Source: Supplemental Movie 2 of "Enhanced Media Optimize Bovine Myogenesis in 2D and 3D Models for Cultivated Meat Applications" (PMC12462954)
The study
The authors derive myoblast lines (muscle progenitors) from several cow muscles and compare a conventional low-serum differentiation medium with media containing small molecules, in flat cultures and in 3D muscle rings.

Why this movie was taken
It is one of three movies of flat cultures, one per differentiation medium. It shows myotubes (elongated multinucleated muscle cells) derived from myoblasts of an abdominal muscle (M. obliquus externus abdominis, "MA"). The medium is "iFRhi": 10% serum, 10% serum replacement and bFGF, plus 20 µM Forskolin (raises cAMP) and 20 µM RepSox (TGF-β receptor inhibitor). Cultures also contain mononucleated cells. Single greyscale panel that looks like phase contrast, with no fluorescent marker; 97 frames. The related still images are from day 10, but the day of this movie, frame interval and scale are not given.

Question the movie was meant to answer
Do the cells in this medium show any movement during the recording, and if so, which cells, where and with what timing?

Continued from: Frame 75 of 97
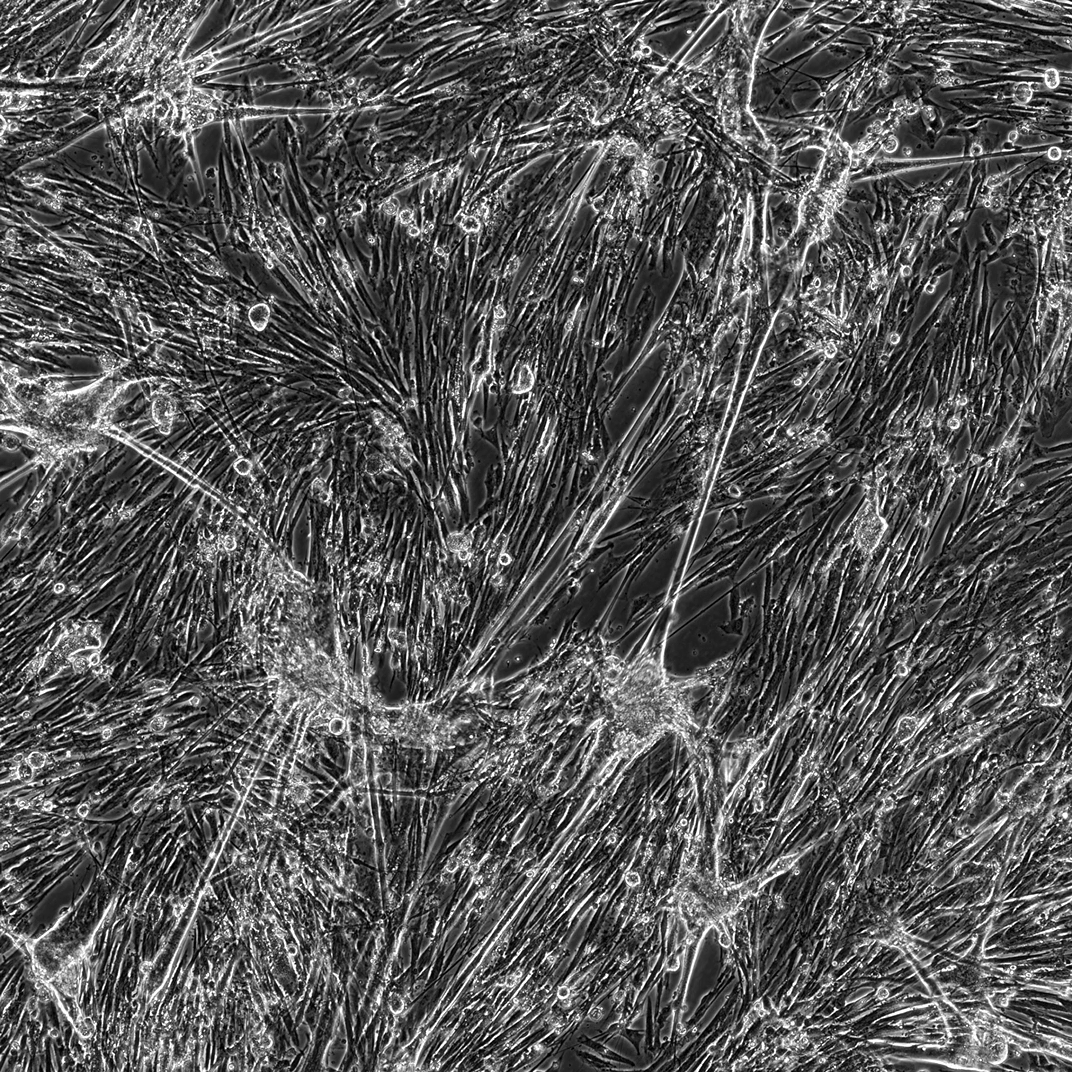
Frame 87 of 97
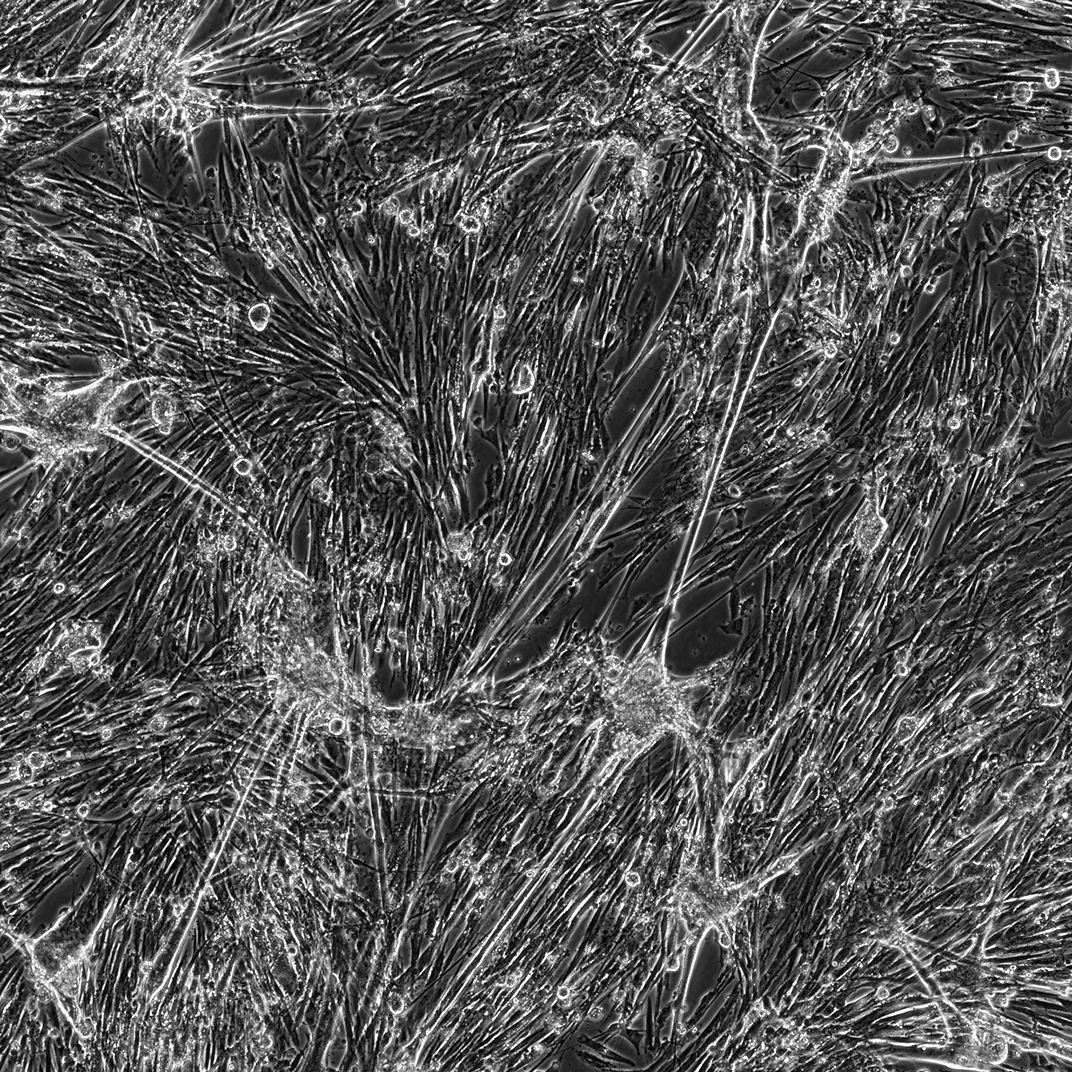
Myotubes linked to the two central clumps now fire mostly single, well-separated contractions. The pair relaxes by frame 77, draws together at 78, rests from about 80 to 83, contracts at 84, is back at rest at 85, contracts again at 86 and is mostly apart at frame 87. The third clump, at the far end of the long cable, takes part each time, and begins to move very slightly at frame 83, just before the pair. Each contraction is over within about a frame or two, fitting brief calcium release followed by reuptake and recoil to the same resting position.

Longer and more complete rests than in the opening bout suggest the drive has thinned out, perhaps through fatigue, slower recovery of excitability or chance variation. The separate clump with radiating cables lets go at frame 83, jumping most of the way back along its cables after about a dozen frames of displacement; by 87 it is back near its earlier position. That release is out of step with the central pair, which is still at rest, so the two belong to different contracting groups. Mononucleated cells in the surrounding sheet show no clear crawling.

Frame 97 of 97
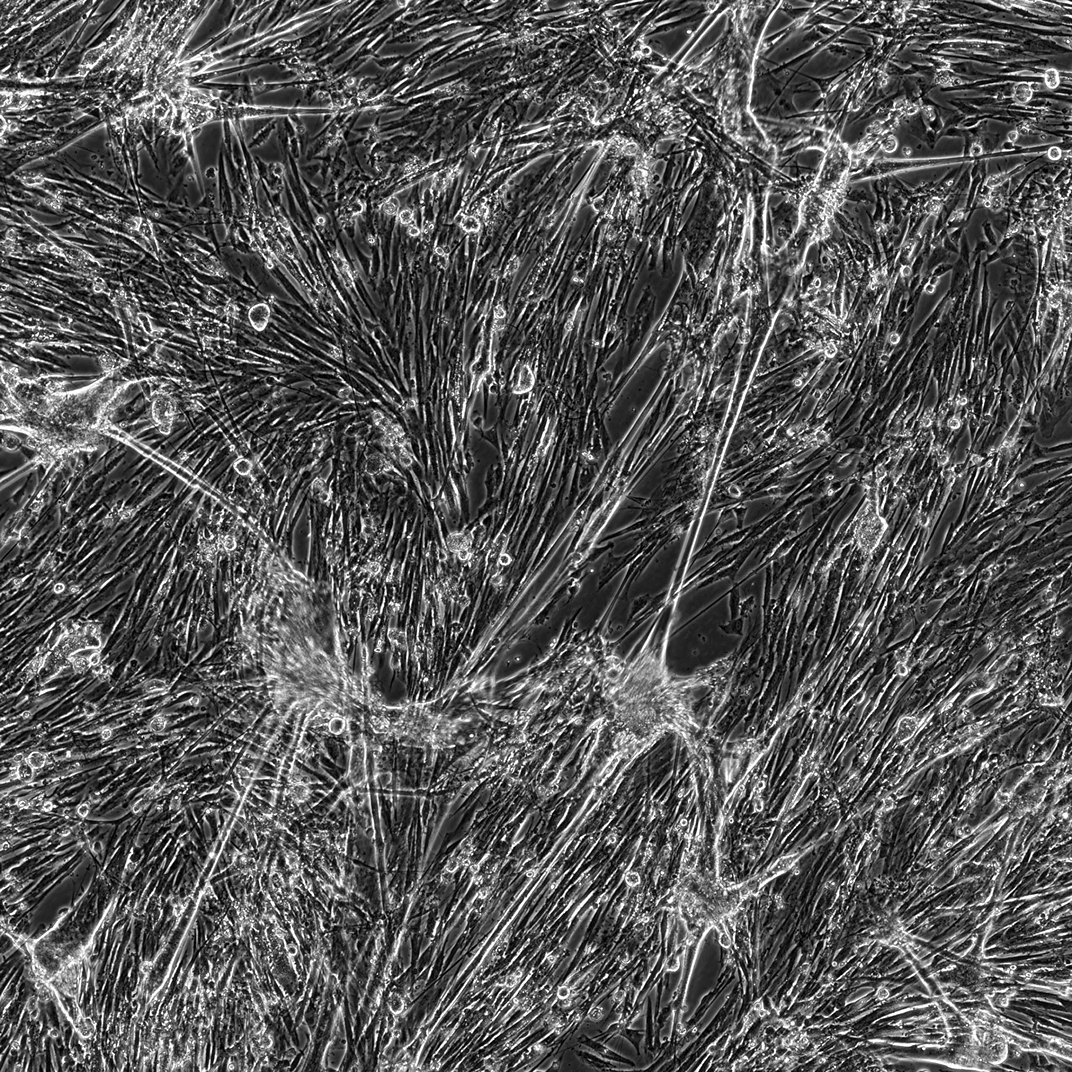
Myotubes across the connected clumps contract twice more, rest, and start again in the last frame. The central pair draws together at frame 88, is at rest by 90, contracts at 91, and is still and wide apart from 93 to 96. At frame 97 both clumps smear, the one away from the cable in directional streaks, and the third clump at the far end of the long cable is further along its stroke than they are. Nearby rounded and spindle cells stay sharp. The movie ends before the recoil, but every earlier contraction of this kind reversed.

The smears are only strokes caught in mid-exposure; crisp displacements in between show far more contractions, in one long opening bout and then shorter, scattered ones. Full rest occupies about 4 of the first 48 frames and 19 of the last 49, so activity became sparser. The three clumps share one excitable or tightly linked network, often led from the cable's far end, while the clump with radiating cables keeps its own timing. Mononucleated cells in the surrounding sheet keep their places from the rest at frames 37 to 39 to the rest at 93 to 96, so the movement in this medium is contraction of myotube networks, with attached cells probably carried along.

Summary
Bovine myogenic cells form a crowded, aligned sheet, with dense clumps joined by straight, probably tensioned cables. Myotubes in or attached to several of these clumps contract spontaneously and repeatedly. Calcium-triggered sarcomere shortening would draw the tethered tissue in, and calcium reuptake would let it recoil; only the movement is visible, not calcium or sarcomeres.

Two central clumps move toward each other from a reproducible, wide-apart resting position and return to it. The upper edge of the clump at the cable's foot travels by up to about 0.7–0.9% of the field's width, and its partner less. A third clump, at the far end of the long cable, contracts with them. The network is active almost continuously from frame 5 to 36, including a held contraction at 14–21 and alternation nearly every frame around 22–29. Shorter bouts follow at 40–47 and 51–56, around 61–66 and at 70–76, then mostly single contractions at 78, 84, 86, 88 and 91, with a new one beginning at 97. Full rests fall at 3–4, 38–39, 49–50, 57–60, 80–83 and 93–96 (at 50 and 60 for the central pair only). Smears at 1, 7, 44, 53, 71 and 97 are strokes caught in mid-exposure. A separate clump with radiating cables holds displaced positions from about 5 to 27 and 71 to 82, on its own schedule. Real durations and rates are unknown because the frame interval is not given.

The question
Yes. Movement is strongest in the two central clumps, their bridge, the third clump and the strands joining them, and in the separate clump with radiating cables; a few small clumps near the edges of the field also stir weakly. Comparing frame 39 (rest) with frame 41 (contracted) shows it best. Timing is in irregular bouts that become sparser: about 4 of the first 48 frames show the central pair at full rest, against 19 of the last 49. Alternation close to the frame interval means twitches could be undersampled. Rounded and spindle-shaped cells in the sheet stay sharp and in place, which excludes stage shake, and mononucleated cells show no clear crawling. Which cells contract is inferred without a marker.

The companion movies support a link with the medium. With the same measurement, about 20% of the field moves by more than a pixel here, about 40% in the other small-molecule medium (iFRC) and under 1% in the conventional medium, although cables and dense patches are present there too. One movie per medium, with timing not given, cannot prove the medium caused it.

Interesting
1. The third clump leads. At frames 50, 60 and 69 it is already moving while the central pair is at rest, and the pair contracts in the next frame. That order is fairly certain; the cause is open. Passive tugging should move both at once, so spreading excitation or a stretch-triggered contraction is more likely. Cultured rat myotubes show bursts of action potentials together across the dish, probably through electrical connections [PMC5095645]. Fast calcium imaging, cutting the cable and gap-junction blockers could separate these.

2. The network changes mode, from a long bout with held contraction and incomplete relaxation to brief single contractions with full rests. The change is clear in this movie; fatigue, falling excitability or chance could explain it. Faster, longer recordings with calcium imaging would show whether the held phase is a true tetanus or undersampled twitching.

3. Neighbouring groups are independent: the clump with radiating cables shifts, holds for a dozen frames or more and lets go out of step with the central network, while most aligned cells stay still. Separate electrical territories, different maturity or looser attachment of clumped myotubes could each contribute. Staining for sarcomeric α-actinin and connexins after filming, and electrical pacing of the whole dish, could distinguish them.

